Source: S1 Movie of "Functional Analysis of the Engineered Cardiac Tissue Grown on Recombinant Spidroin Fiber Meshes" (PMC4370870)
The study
The authors seed ventricular heart cells isolated from 1–3 day old Wistar rats on electrospun meshes of recombinant spider dragline silk proteins (spidroins), and test cell attachment, morphology, contractile activity and the spread of electrical excitation in the cultures.

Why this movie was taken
It is part of the inspection of contractile activity in cultures 3–5 days old, with no external stimulation described. The substrate is a randomly oriented fibre mesh of rS2/12-Linker-RGDS, a spidroin 2 analogue carrying the cell-adhesion sequence RGDS at its C-end. The paper says these cultures were observed by phase-contrast microscopy; the grey-scale frames fit this, and no fluorescent marker is described for this movie. Single panel, one field of view; scale bar 50 µm (a second bar marks 100 pixels). 107 frames; frame interval and total duration are not stated. The first frame is much darker than the last; the paper does not explain this.

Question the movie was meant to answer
Is there any contractile movement in cells cultured on this mesh, and if so, how is it distributed across the field and over time?

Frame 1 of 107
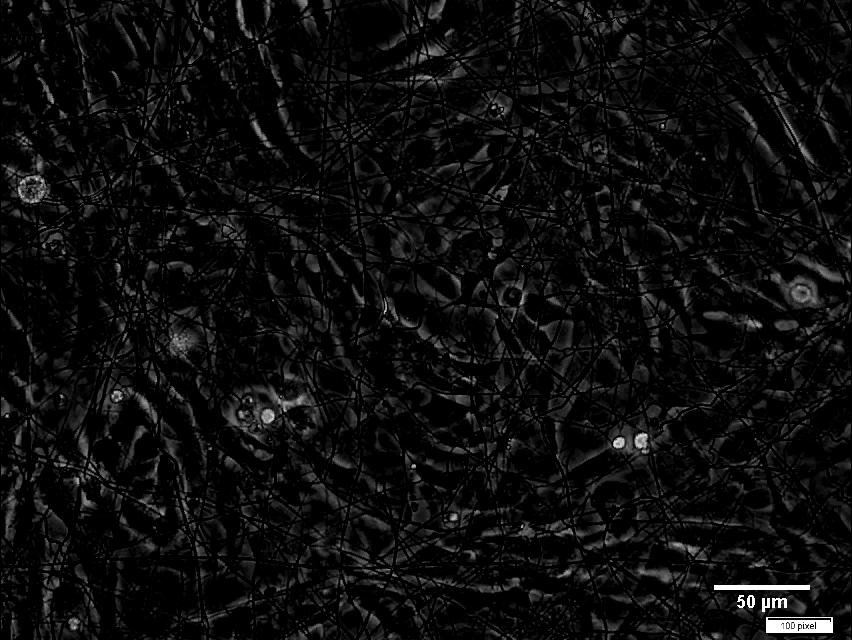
Ventricular cells from newborn rats have formed a crowded, apparently near-continuous layer on a random mesh of spidroin fibres, visible as thin straight lines crossing in every direction. Such isolates usually mix cardiomyocytes with fibroblasts, which cannot be told apart reliably here without a marker. The RGDS sequence on the silk is a ligand for integrins, so cells can anchor to the fibres and pull against them. Neonatal cardiomyocytes are known to depolarise spontaneously: calcium enters, the sarcoplasmic reticulum releases more, and sarcomeres shorten. Where gap junctions join neighbours, excitation spreads and they beat together; poorly coupled cells twitch alone or are only dragged passively. With no stimulation described, the movie tests whether this intrinsic beating occurs and how widely it is shared.

At this moment the cells look well attached: many are flattened and polygonal, while others are elongated and lie side by side in local bands, especially near the lower right and along the left side. A few rounded, highly refractile bodies, roughly 7–15 µm across, are probably loosely attached or dying cells. One still frame cannot show whether the layer is relaxed, contracting or quiescent, and its dimness hides cell borders and says nothing about activity.

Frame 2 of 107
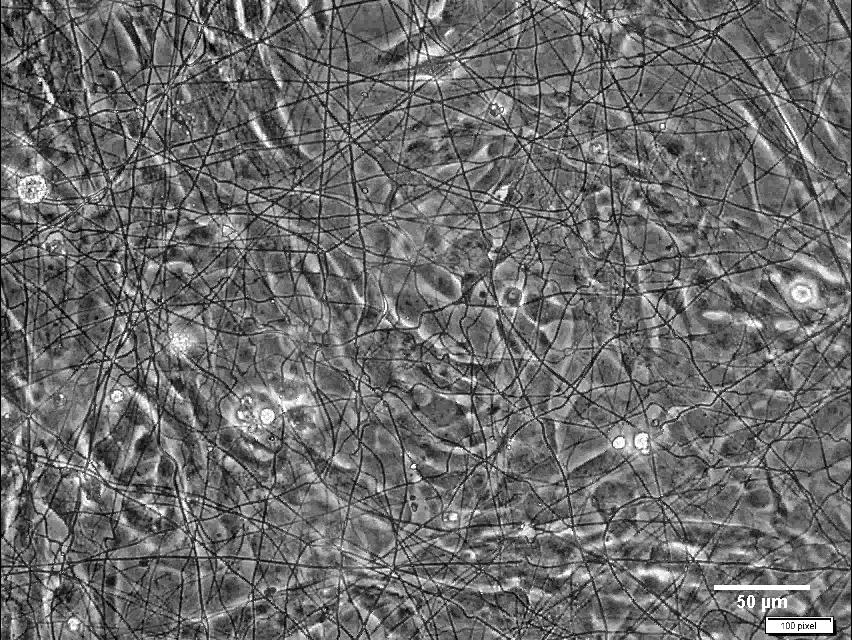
The layer shows no clear contraction over this single step: the rounded cells, the elongated bands and the fibre crossings keep their places, and the overall brightening is an exposure or display change, not a cell response. That doesn't make the culture quiescent. Neonatal cardiomyocytes in other cultures shorten for a fraction of a second and then rest, so two neighbouring frames, with the interval unknown, could both fall in the relaxed phase.

The tissue's architecture is now easier to read. Flattened cells abut one another through much of the mesh, giving the contacts that gap-junction coupling would need, though junctions themselves can't be seen. Many silk fibres prove wavy or kinked, so my earlier description of them as straight was incomplete. Such slack probably comes from spinning, cell traction or both; if the fibres are compliant, they could bend with attached cells and reveal a beat, without proving that every moving cell contracts actively.

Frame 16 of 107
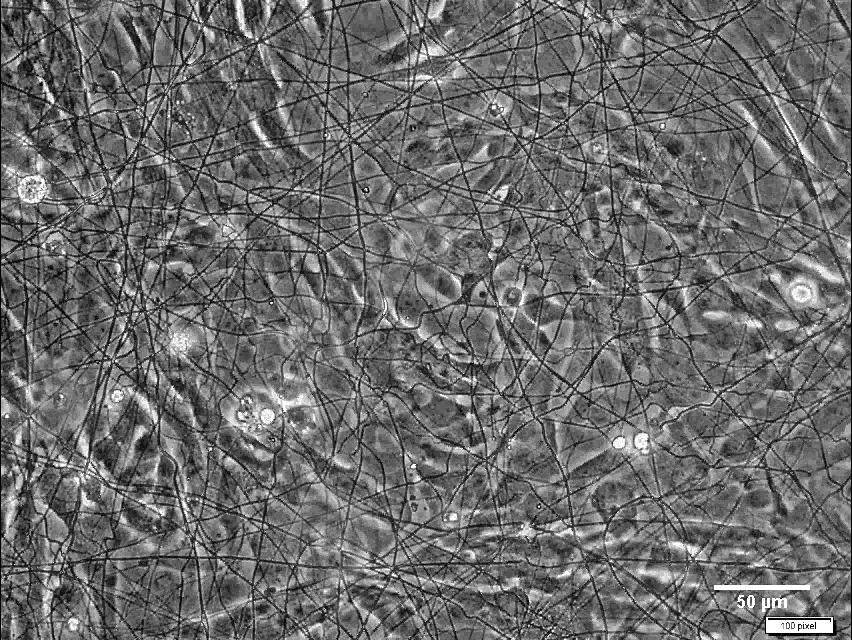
Small groups of cells twitch one after another while the layer as a whole holds its resting shape, so the culture is active although no field-wide beat occurs between frames 2 and 16. An elongated cell in the upper left coarsens at about frames 3–4, with the right part of the lower-right band changing at frames 3–5. Two neighbouring cells in a small group above the centre then fold separately, at frames 6–9 and 10–12, and the left part of the band bends its fibres at frames 9–11. Each change fades within a few frames, and the refractile rounded cells and the flattened cells between these sites keep their positions, so this is neither drift nor migration.

Brief, reversible coarsening confined to one or two cells fits sarcomeres shortening and relaxing locally. Either the cells fire alone because they are poorly coupled, or calcium escapes spontaneously from the sarcoplasmic reticulum without exciting the neighbours. The staggered timing, even between adjacent cells above the centre, argues against a shared trigger here.

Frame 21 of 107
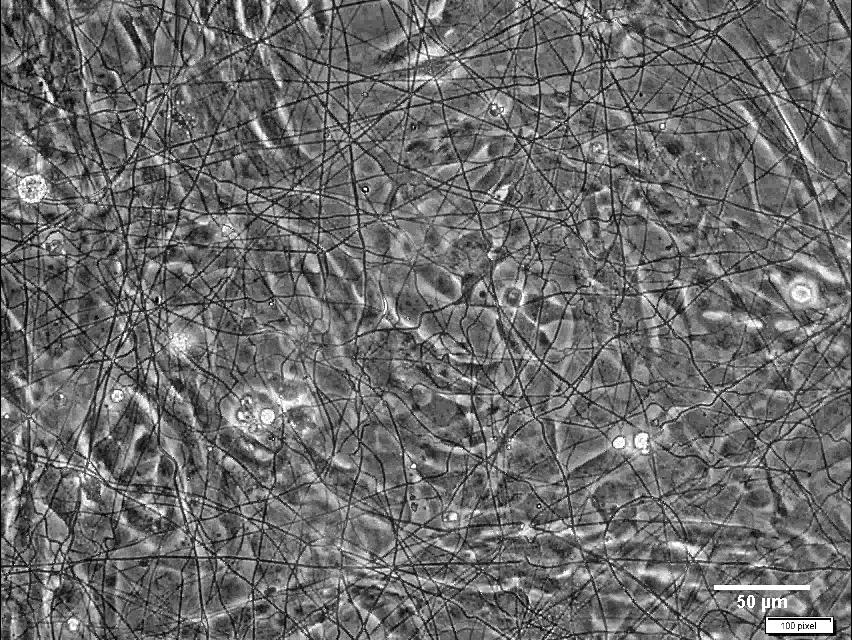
The layer rests from frame 16 to frame 20, and then cells in the upper left and along the left side begin to shorten at frame 21. Their texture and the attached fibres change only slightly, but the change covers many neighbouring cells at once, unlike the earlier one- or two-cell twitches. The centre, the cells to its right and the lower-right band still hold their resting layout, and the paired rounded cells have not moved, so this isn't a focus or stage shift.

So faint a change probably catches the first force after excitation, when calcium has just begun to rise and few cross-bridges have attached. It could also be a local event that stays on the left. In the frames before it, the still, slack fibres argue against any forceful contraction, although very small ones would be missed, and stillness alone cannot separate a diastolic pause from cells that are not firing.

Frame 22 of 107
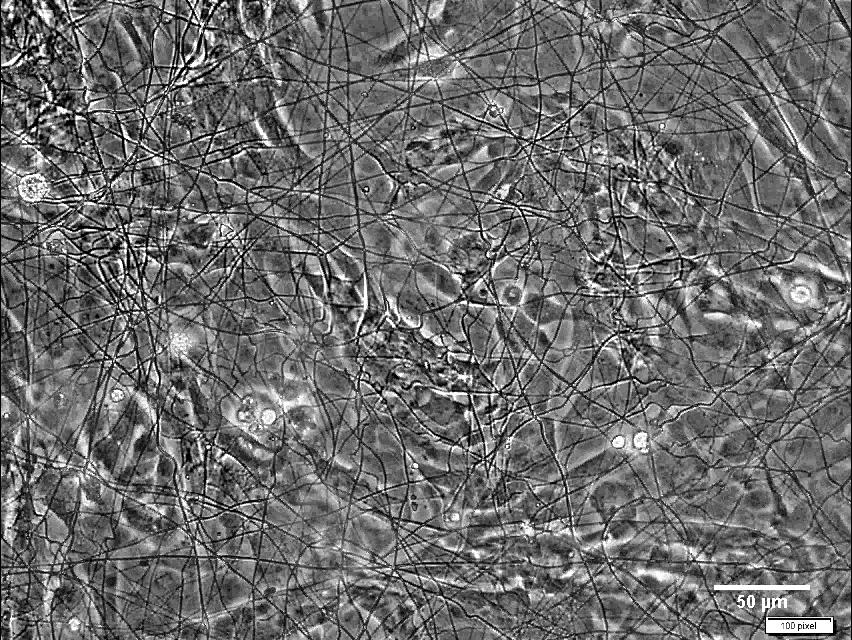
The culture contracts as a shared beat: the shortening that began faintly on the left now involves cells in several patches across the field. Cell texture coarsens abruptly and slack silk fibres shift, bend and gain bright edges in the upper left, along the left side, in the centre and right of centre. The lower-right band changes too, but more weakly. Cells probably thicken as their sarcomeres shorten, lifting attached fibres slightly out of focus. A general focus change is unlikely, because flattened cells between the patches stay almost unchanged and the paired rounded cells remain sharp, pulled by only about half a micrometre.

Onset within about one frame across some 300–400 µm suggests a shared excitation followed by calcium release. In paced neonatal rat monolayers conduction runs at about 19 cm/s (PMC5431527), which would cross this distance in some 2 ms. The left-hand lead may therefore reflect slower conduction through a patchy layer, or faster force development there. The quiet areas may hold fibroblasts or weakly contracting myocytes.

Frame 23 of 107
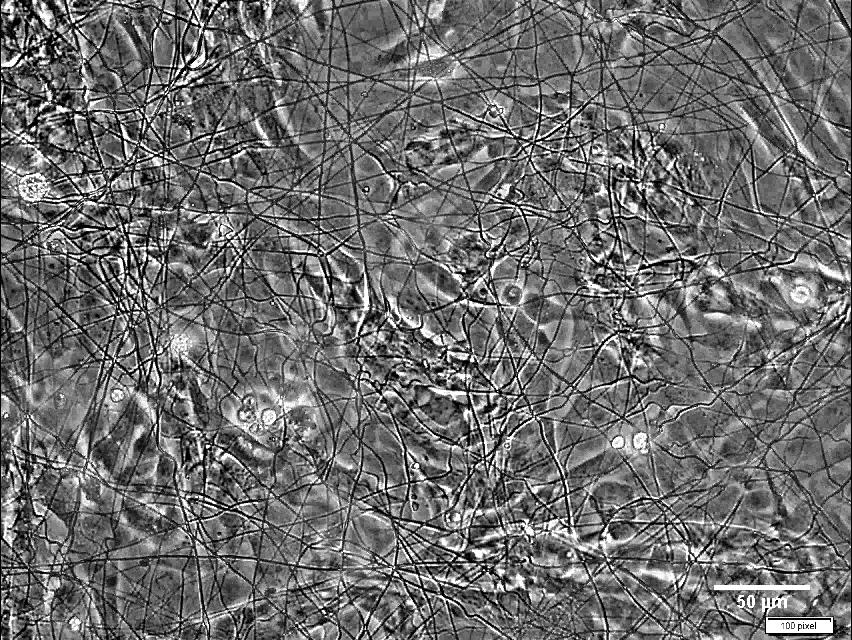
The contraction strengthens everywhere and the lower part of the culture catches up, including the lower-right band of elongated cells. In this band, which had only begun to shorten at frame 22, the fibres bend and gain bright edges, some shifting by a few micrometres, and the cells coarsen in texture; fibres below the central patch change too. The paired rounded cells nearby are pulled by less than 1 µm, so this is local tension rather than stage drift.

The band runs behind the upper left by roughly half a frame and behind the centre by less. Excitation may reach it late, perhaps along a narrow or poorly coupled path between the patches, or its cells may develop force more slowly. The already contracted cells might also be pulling the band through shared fibres, but its strong internal rearrangement makes active shortening more likely. With the frame interval unknown, no conduction speed can be derived. Relaxation has not clearly begun.

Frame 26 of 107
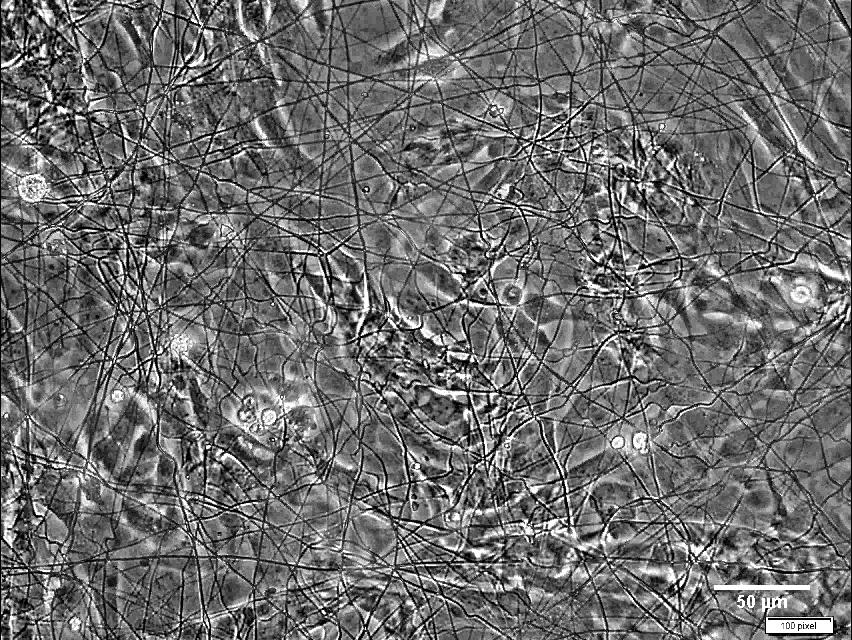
The culture is passing from shortening into an uneven relaxation. The lower-right band keeps shortening just after frame 23: its fibres draw further together, and a bright convergence point sharpens below the paired rounded cells and stays to frame 26. Meanwhile the upper-left and left patches and the small group above the centre, all early starters, are easing, with their coarse texture softening. The central patch began early too, yet still looks largely contracted, so relaxation does not simply follow the order of onset.

In cardiomyocytes generally, relaxation follows calcium removal, mainly by SERCA into the sarcoplasmic reticulum and by sodium–calcium exchange. Patches may differ in calcium clearance, or in how far neighbours and the silk hold them under tension. The band's further shortening as other patches let go favours its own late contraction over passive pulling, though the still-contracted central patch could contribute. The softening is gradual, slower than the one-frame onset.

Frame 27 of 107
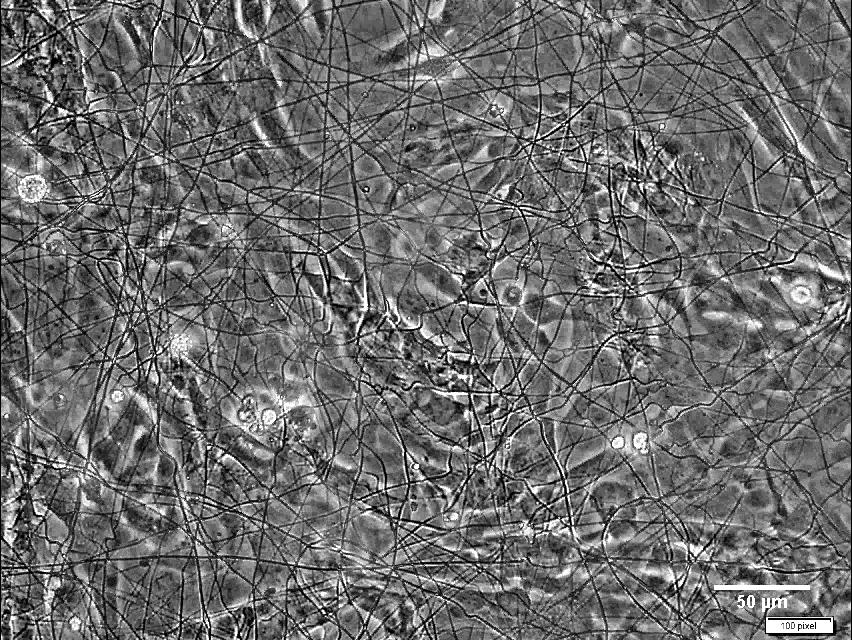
Relaxation now reaches the two areas that were still contracted: the central patch loses much of its coarse texture, and the lower-right band softens as its bright fibre edges fade. The patch right of centre and the upper-left cells ease further too. The paired rounded cells stay sharp and within 1 µm of their resting place, so this is a change in the contracting cells rather than a loss of focus.

The band was last to shorten, yet it lets go alongside or slightly before the central patch, which began a fraction of a frame earlier. Contraction therefore seems to last different times in different patches. Falling cytosolic calcium and detaching cross-bridges probably account for the release, with bent silk and stretched neighbours perhaps adding elastic recoil. Relaxation is incomplete: bright, bent fibres persist along the central patch, and the convergence point in the band is weaker but still visible. These cells may still bear tension, or the fibres may be returning slowly.

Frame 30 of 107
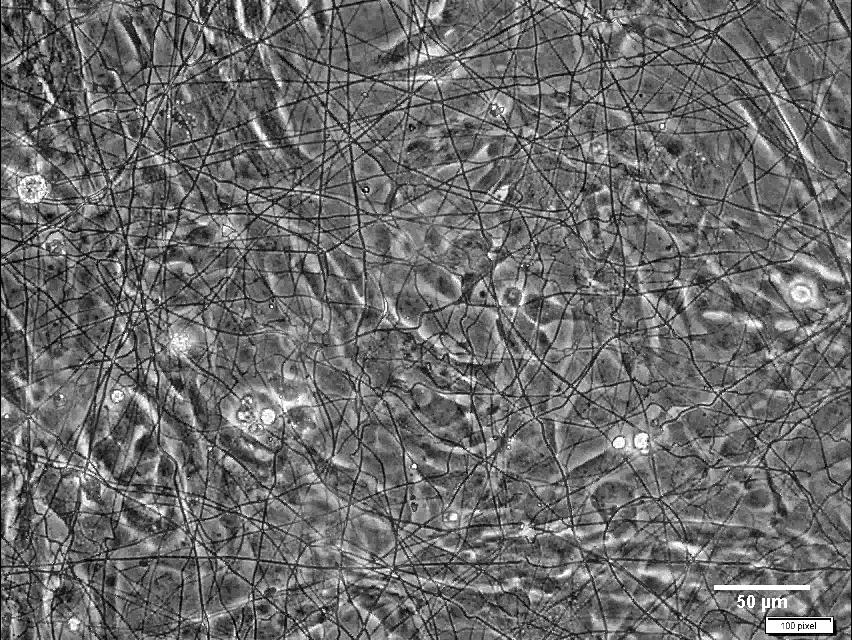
The culture completes most of its relaxation, and the beat ends without lasting contracture. The central patch and the patch right of centre release mainly from frame 27 to 29: coarse cell texture gives way to smooth, flattened cell bodies, and bent silk fibres lose their bright double edges. The lower-right band lets go as well, its fibre convergence point fading. Little changes from frame 29 to 30, apart from slight residual texture in the central patch and the upper-left cells.

The tension left at frame 27 was therefore temporary. Calcium removal and cross-bridge detachment probably drive the release, with the mesh and stretched neighbours helping cells re-lengthen. Fibres and cells settle together, so recoil cannot be separated from sarcomere relaxation, but attachments evidently survived the pull.

The visible contraction lasted roughly eight to nine frames, about five of them above half strength, with an abrupt onset and a tapering release. About twenty frames with only local twitches came before it. One event cannot establish a rhythm.

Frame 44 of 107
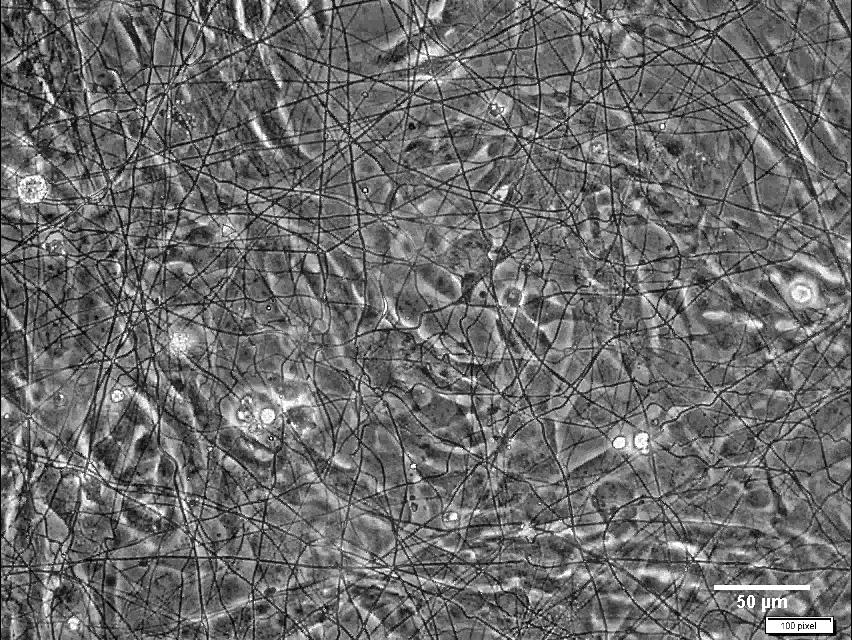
The culture stays without a shared beat from frame 30 to 44, but local twitches resume almost at once. An elongated cell in the upper left coarsens at about frames 30–32 and the cells beside it at 32–34. Later, one cell of the small group above the centre folds at frames 40–43, and the right part of the lower-right band twitches at frames 39–43. Between these sites the polygonal cells, the paired rounded cells and the kinked silk fibres hold their places, so the mesh has settled without lasting displacement.

In the band the disturbance travels: it crosses about 70 µm over two to three frames, whereas the shared beat spread over more than 300 µm in about one. So slow a spread suggests calcium release passing along the cells from store to store, rather than an action potential. In adult rat ventricular cells such calcium waves run at roughly 130–150 µm/s under adrenergic stimulation (PMC4838269). Neighbouring cells firing in turn remain possible. Either way, these cells can contract soon after the beat, yet fail to excite the rest of the layer.

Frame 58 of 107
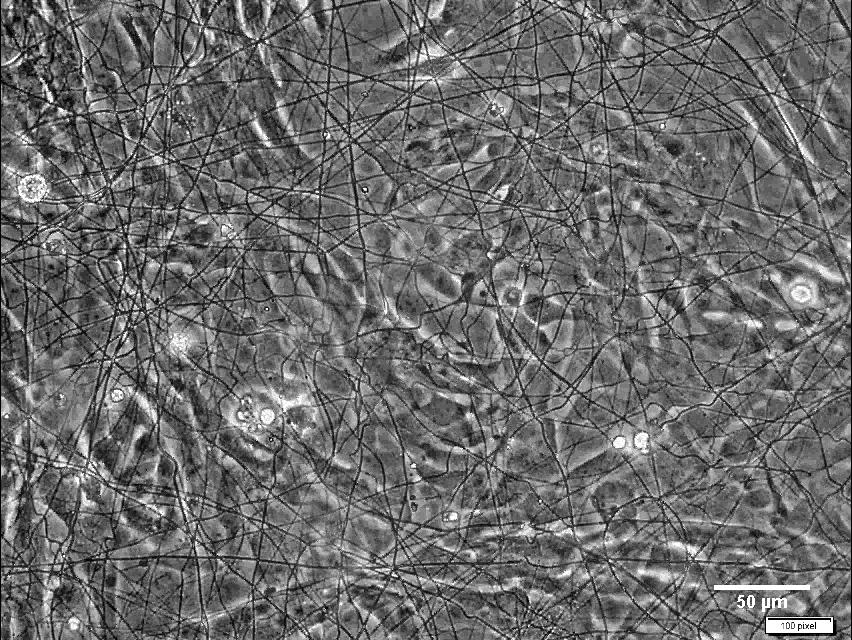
The culture fires a second shared contraction, so the first was not a one-off. Before it, only local twitches occur: a second cell in the group above the centre folds at frames 47–50, next to the one that twitched around frame 41, and the left part of the lower-right band tightens weakly at frames 51–55. Neither spreads, and the layer is at rest at frame 57.

Within the next frame, cells in the upper left and along the left side shorten together: texture coarsens, elongated cell bodies change outline, and attached silk fibres shift and gain bright edges. The centre and the cells right of it change only slightly, and the lower-right band not at all. The paired rounded cells stay put and sharp, which argues against drift or refocusing.

The left-hand cells therefore lead again, as at frame 21. Excitation may enter from that side, or these myocytes may develop force soonest. The two rises lie about 37 frames apart, but one interval cannot show regular pacing.

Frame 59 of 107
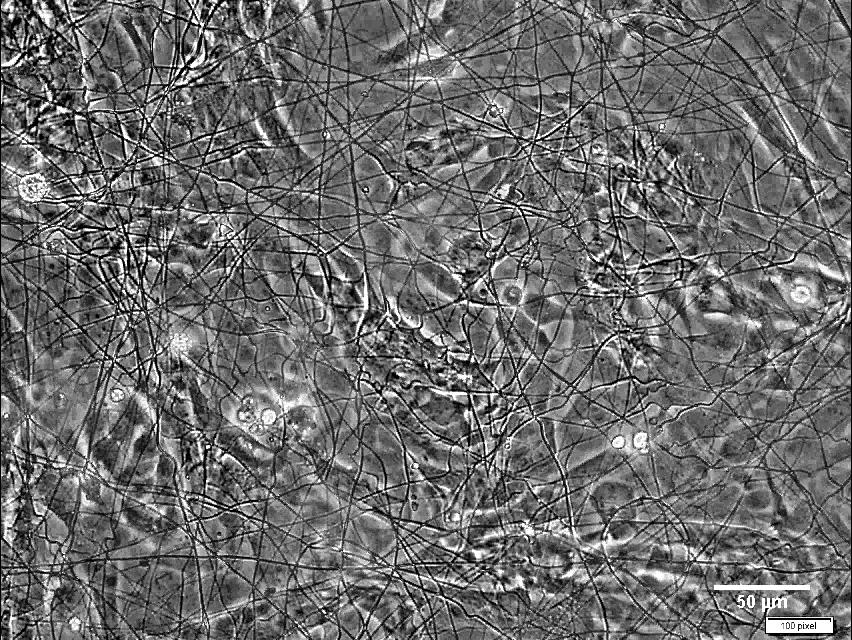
The second contraction now spreads through the same network as the first. From frame 58 to 59 the patches in the centre and right of centre shorten abruptly: cell texture coarsens, a dark cell above the central patch changes outline, and slack silk fibres bend and gain bright edges. The upper-left and left areas contract harder. A small rounded cell below the centre is pulled about 1.5 µm toward the band, while the paired rounded cells shift by only about half a micrometre, so the pull is local.

The lower-right band joins too, again last: the left-hand areas were already shortening at frame 58 and the centre had just begun, when the band was still at rest. The order of the first beat is thus repeated, with lags shorter than a frame. Excitation may have entered from the left, or frame 58 may simply have caught the first-developing force, with slower cells following.

Recruitment of the same patches in the same order suggests coupled myocytes sharing a trigger, probably through gap junctions, although pull through shared fibres also contributes. Flattened cells between them still barely deform.

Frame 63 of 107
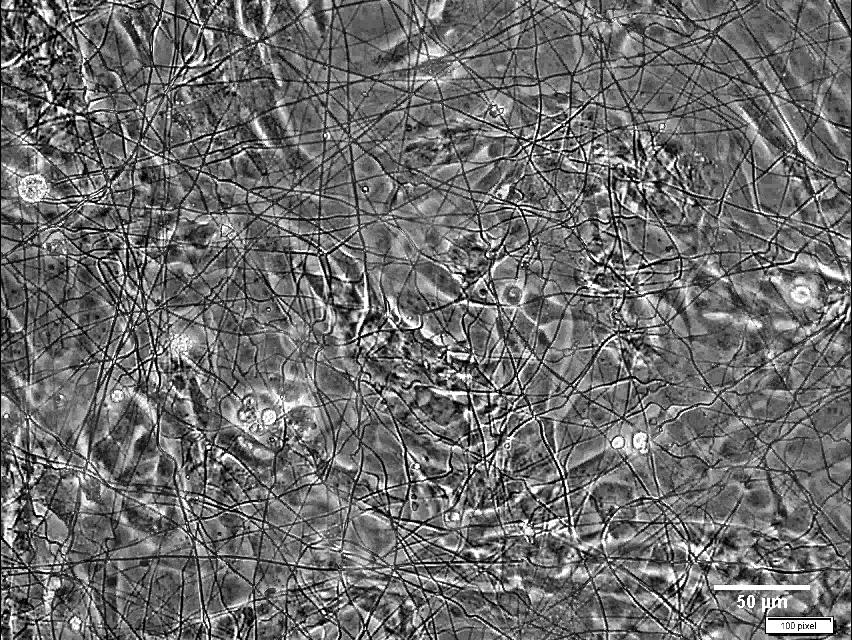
The second contraction peaks and begins an uneven release, much like the first. From frame 59 to 61 all active patches tighten further, and in the lower-right band the fibres draw together and the convergence point below the paired rounded cells sharpens where it did in the first beat, then persists to frame 63. By then the left-hand patch, the small group above the centre and the dark, textured cells toward the right edge are smoothing out, while the central patch remains coarse with strongly bent fibres. The paired rounded cells stay sharp and shift by less than 1 µm, so focus has not changed.

The return of both the convergence point and the early-easing, late-easing pattern suggests that each patch has fairly stable mechanics, set perhaps by its myocytes' calcium clearance, its alignment and its silk attachments. A fresh, random mix of contracting cells at each beat would be unlikely to reproduce this. The right end of the band stays fully tight at frame 62, when the left-hand areas have begun to ease, which favours active force there, although the still-contracted centre may also pull on it.

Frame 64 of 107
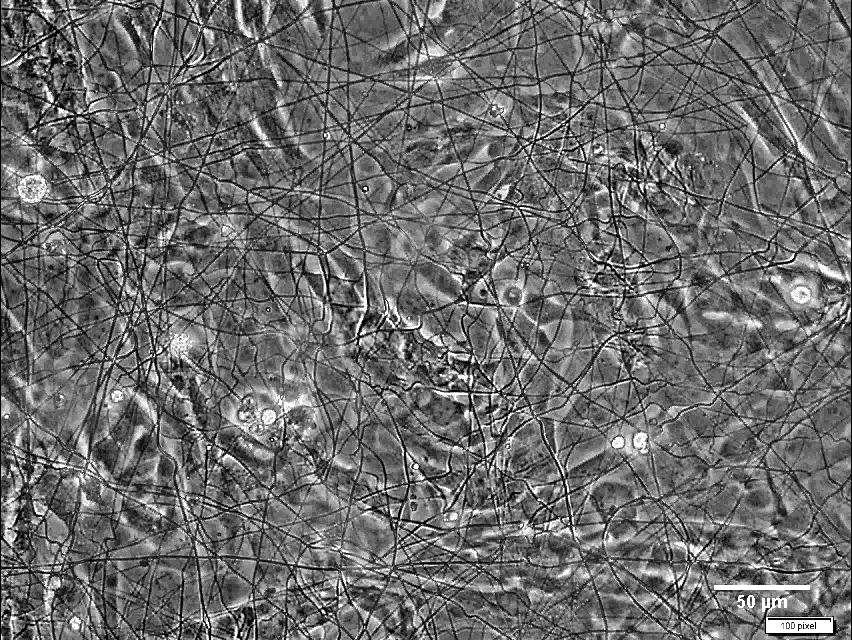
The second contraction now releases in its slowest areas. Between frames 63 and 64 the central patch loses much of its coarse texture, especially along its lower side, and the lower-right band smooths as its fibre edges fade and the convergence point weakens. The upper-left cells and the patch right of centre ease further. The small rounded cell below the centre moves back by about 1 µm, almost to its resting place, as tension falls, while the paired rounded cells stay sharp.

The central patch makes this large release about five frames after its onset, as in the first beat, so its contraction duration looks reproducible. That fits a stereotyped calcium transient and cross-bridge detachment rather than irregular twitching, although calcium isn't measured. The band again lets go alongside the centre, so falling pull from the centre could contribute to its release. Release remains incomplete: fibres along the upper central patch are still bright and bent, as at this stage before.

